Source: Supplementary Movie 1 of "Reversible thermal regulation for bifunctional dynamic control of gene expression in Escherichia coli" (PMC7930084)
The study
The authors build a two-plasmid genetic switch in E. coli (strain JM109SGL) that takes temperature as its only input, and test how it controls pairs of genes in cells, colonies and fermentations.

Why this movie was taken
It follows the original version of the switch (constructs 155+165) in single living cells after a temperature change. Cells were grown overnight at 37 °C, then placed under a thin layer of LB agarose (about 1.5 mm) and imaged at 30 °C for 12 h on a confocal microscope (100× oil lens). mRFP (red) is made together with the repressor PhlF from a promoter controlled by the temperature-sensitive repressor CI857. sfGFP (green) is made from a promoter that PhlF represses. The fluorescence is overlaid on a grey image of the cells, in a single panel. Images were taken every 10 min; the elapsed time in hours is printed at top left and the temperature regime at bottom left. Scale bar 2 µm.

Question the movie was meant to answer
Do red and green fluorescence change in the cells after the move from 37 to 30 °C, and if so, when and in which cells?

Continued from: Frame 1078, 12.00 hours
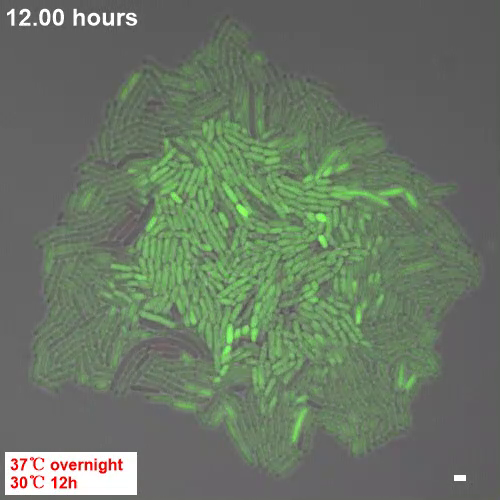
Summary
A two-step repressor cascade turns temperature into a choice of gene. Warmth inactivates CI857, so the cell makes PhlF with mRFP, and PhlF shuts the sfGFP promoter. At 30 °C, CI857 should stop this synthesis, leaving growth to dilute existing PhlF until sfGFP is released.

The founder began full of mRFP, without evident sfGFP. It divided by about 0.9 h, and its lineage reached four cells by about 2 h and eight by 3.4 h while mRFP faded in every branch. Summed over the lineage, mRFP stayed almost level from about 2 to 4.5 h, so the fading was mainly dilution. Cells diverged from about 4.2 h. By 6.5 h most had lost nearly all visible mRFP, but three that had not divided since about 3 h, and had almost stopped growing, kept it. sfGFP appeared between 8.4 and 8.8 h, after roughly seven doublings of cell number, and filled most growing branches by about 10 h. It then rose about fourfold in the core and about twofold at the rim by 12 h. A few cells still carried faint mRFP, and others showed little of either reporter.

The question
Yes: mRFP falls and sfGFP rises, in that order and hours apart, in nearly all growing cells of this lineage. The frames at 0.00, 6.53 and 10.17 h show mRFP alone, then almost neither reporter, then widespread sfGFP; at 12.00 h sfGFP is level at the rim and still rising slowly in the core. Exceptions are the slow growers with mRFP but no evident sfGFP, and scattered rods with little of either.

The movie answers when and in which cells clearly for one lineage, but why only partly. Bleaching is an unlikely cause of mRFP loss, since the slow growers keep a nearly constant level under the same light. PhlF was not measured, no 37 °C control is shown, and smeared images limit single-cell timing and intensity.

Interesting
1. Slow-growing cells keep the 37 °C state for hours. Their mRFP hardly changes from about 4.5 to 12 h, so growth may act as the circuit's clock, with slow cells retaining PhlF. I am confident for mRFP, less so for PhlF; a little residual synthesis could contribute. Measure growth and reporters in a mother machine, and ask whether a degradation tag on PhlF shortens the delay.

2. Short, plump core rods hold more sfGFP than slender rim rods. Slower growth may concentrate the protein, and core landmarks do spread more slowly than the colony. But slow growth should narrow *E. coli* (PMC13426487), and the bright area spreads quickly, so a second layer, which forms first near the centre under agarose (PMC4208374), or a focal change probably contributes. Against it, the footprint shows no slowdown, which accompanied layering in that work. My confidence is low to moderate. Collect z-stacks and compare with cells confined to one layer.

3. Dark rods, often long, cluster along the concave edge beside bright relatives. They appear to descend from the sister of one slow grower, so they may share plasmid loss, poor physiology or residual PhlF. The pattern is clear, its cause is not. Track lineages, label both plasmids, and add a constitutive chromosomal reporter.

